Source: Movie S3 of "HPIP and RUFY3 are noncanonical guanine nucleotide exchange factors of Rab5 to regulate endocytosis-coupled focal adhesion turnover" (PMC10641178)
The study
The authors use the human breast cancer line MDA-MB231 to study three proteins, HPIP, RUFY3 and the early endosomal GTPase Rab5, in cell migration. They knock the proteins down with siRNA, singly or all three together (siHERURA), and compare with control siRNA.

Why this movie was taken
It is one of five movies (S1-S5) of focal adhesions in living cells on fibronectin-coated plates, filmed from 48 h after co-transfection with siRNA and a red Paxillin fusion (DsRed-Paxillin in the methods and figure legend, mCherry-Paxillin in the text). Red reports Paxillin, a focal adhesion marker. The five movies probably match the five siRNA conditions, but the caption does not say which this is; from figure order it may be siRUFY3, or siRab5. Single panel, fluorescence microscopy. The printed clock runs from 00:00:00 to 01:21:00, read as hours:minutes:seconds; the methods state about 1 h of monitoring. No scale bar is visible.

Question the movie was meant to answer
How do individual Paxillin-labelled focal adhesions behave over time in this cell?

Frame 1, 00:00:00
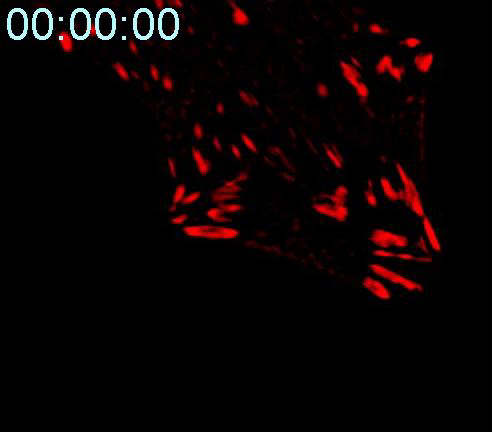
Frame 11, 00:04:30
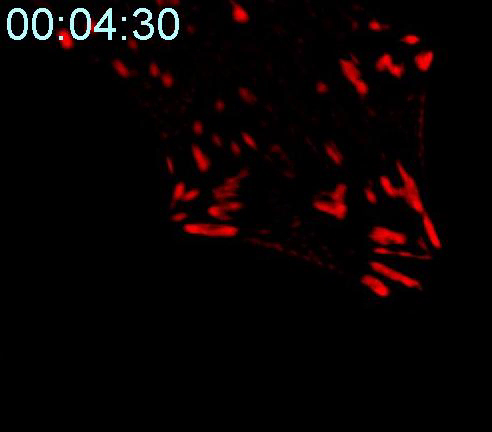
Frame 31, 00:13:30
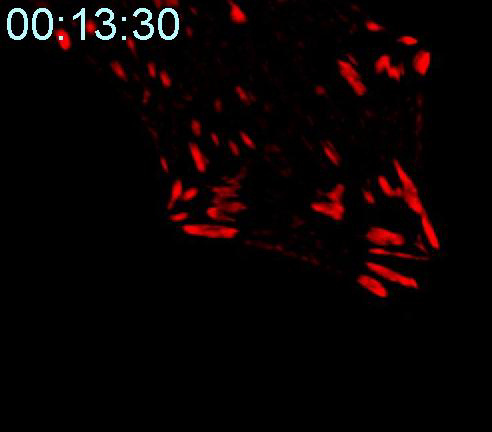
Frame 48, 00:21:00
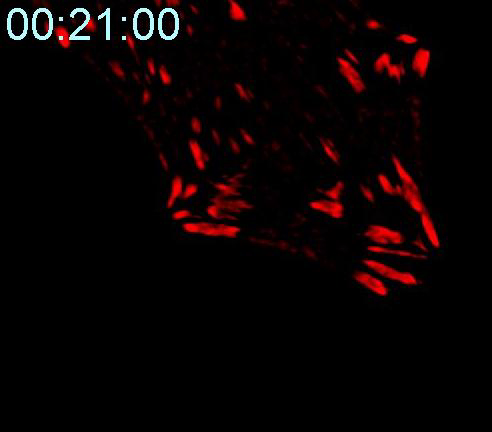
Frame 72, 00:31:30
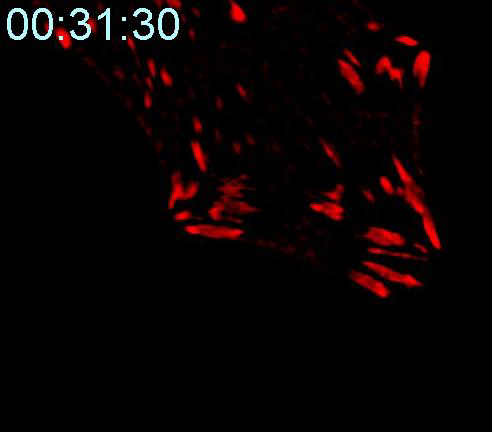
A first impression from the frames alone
Weakening mature plaques show a ladder of parallel oblique strands. Seen: the long upper-corner plaque starts almost solid and by 01:15-01:21 is a row of short strands slanting across its long axis. The stack above the bar already looks like this at the start, turns into crossing zigzag strands around 00:42-00:48, and is largely gone as a stack by 01:03. Inference: a plaque may be built from side-by-side strands, each on its own actin bundle, that become visible as paxillin between them is lost. Oblique stacking is not expected if every bundle follows the plaque's long axis. Super-resolution work in other cells has shown linear subunits in adhesions, but their oblique arrangement as a stage of loss seems less obvious.

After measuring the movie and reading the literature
Cell anchor patch splits beside a growing neighbour
In one breast cancer cell, one adhesion patch appeared to split into two strips beside a separate third strip that had grown next to it, which resembles the published lengthwise splitting of focal adhesions and is not shown to be a stage of their loss.

Focal adhesions are patches where actin cables grip the surface. The first reader saw two large patches become ladders of oblique strands and proposed that loss exposes hidden subunits.

What goes against the finding comes first. Only one clean new split was found, in one of about 14 large plaques in one cell. One of two gap measures, a max-projection across the strands, shows no increase with time. A blind count of plaques with several maxima shows no steady trend in this movie (0.60, 0.80, 0.68) and a fall in S5. Actin was not imaged, so the bundle mechanism is untested.

What is seen: S3 holds 55 distinct images. The upper plaque ends as three strands. The top one was never part of it: it was separate in frame 1 and grew from 10 to 22 pixels. A line profile shows the gap inside the main plaque deepening from 0.03-0.22 in the first 20 min to 0.27-0.50 late. The obliqueness has a plain origin. By 45 min the main plaque kept its axis (56 to 53.5 degrees) while the outline of plaque plus neighbour turned from 60 to 74 degrees. The final strands, at 43-49 degrees, lie near the original axis, though single measurements scatter from 38 to 57.

The lower stack is streaked from the start. Its zigzag around 42-48 min has a spacing of about 0.5 um, near the optical limit, in a file with half-resolution red and visible coding blocks. Luma shows the same pattern, so compression does not invent it, but its detail should not be trusted.

Loss is not shown to be the cause. The long plaque dimmed to 0.63 against 0.88 overall, but the stack's base rose to 1.30. In S2 a plaque gains a strip without clear loss, although the signal fluctuates and the strip may partly be a growing neighbour. S4 shows a weaker split by eye; S1 shows none. With one cell per condition the knockdown cannot be judged.

The source paper's text and Fig. 6 report intensity decay only; S3 matches the siHPIP panel. The image of supplementary Fig. S3 could not be viewed. The nearest work opened is a review, PMC8614905, describing 300 nm subdomains and citing longitudinal splitting into fixed-width units. The strips here, 0.33-0.46 um before allowing for blur, fit that.

I conclude that this is probably known longitudinal splitting (65%) beside a growing neighbour. Only the setting, 48 h after transfection, is new. Actin and paxillin at higher resolution, in several control and siHPIP cells, would decide it.

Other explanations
1. A special stage of loss, paxillin vanishing between strands (first reader): about 10%. For: long plaque 0.63 and upper stack 0.52 against 0.88 overall. Against: stack already streaked at the start, stack base rose to 1.30, top strand grew. S2 is weak evidence against: signal in that crop went 85, 78, 80, 98, 82, 98, not a steady rise, and other structures enter the crop; it shows only that no clear loss accompanied the split. 2. Optics, processing or compression: about 10% for the long plaque, about 35% for the fine zigzag. For: half-resolution colour, block edges, near-limit spacing, clipped black background, gap closing in blurred images. Against: present in luma too, and in many acquisitions. 3. Separate neighbouring adhesions rather than subunits of one: about 12%. Seen to be true for the top strand; possible for the S2 strip too, whose area grew from 53 to 303 px. 4. Scan-line or interlace jitter: under 3%; the microscope uses a camera and row offsets are not shared consistently.

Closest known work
PMC8614905 (opened), review, the nearest work opened: structured illumination finds subdomains about 300 nm wide along the full long axis (refs 202 Hu 2015, 203 Spiess 2018), and adhesions initially of 300 nm subunits that split during maturation (ref 204, Young and Higgs 2018, 'Focal Adhesions Undergo Longitudinal Splitting into Fixed-Width Units'). Same: side-by-side strips that separate, similar width. Differs: those are spreading cells (3-4 h after seeding for refs 202, 203); here MDA-MB231 filmed from 48 h after transfection. The review notes the subdomains were not seen in a similar study of cells 48 h after seeding. The primary papers were not returned by search and not opened. PMC5187410 (opened): live super-resolution of paxillin adhesions, elongated paxillin structures along actin; no splitting in passages read. PMC7841166 (abstract only): structured illumination of adhesion ends. Left as new: only the setting.

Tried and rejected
Max-projection across strands: no increase in the gap, counted as evidence against. Blind count of maxima per plaque: no steady trend in S3, falling in S5, so no general claim that plaques split as they age. Generic long-axis dip over all plaques: uninformative, it reads dim plaque ends. Scan-line jitter test: no consistent shared row offsets. Luma against chroma: compression does not invent the strands. Staggered sliding of the strips as the cause of the tilt: dropped, because the outline had already turned by 45 min while the main plaque alone had not.

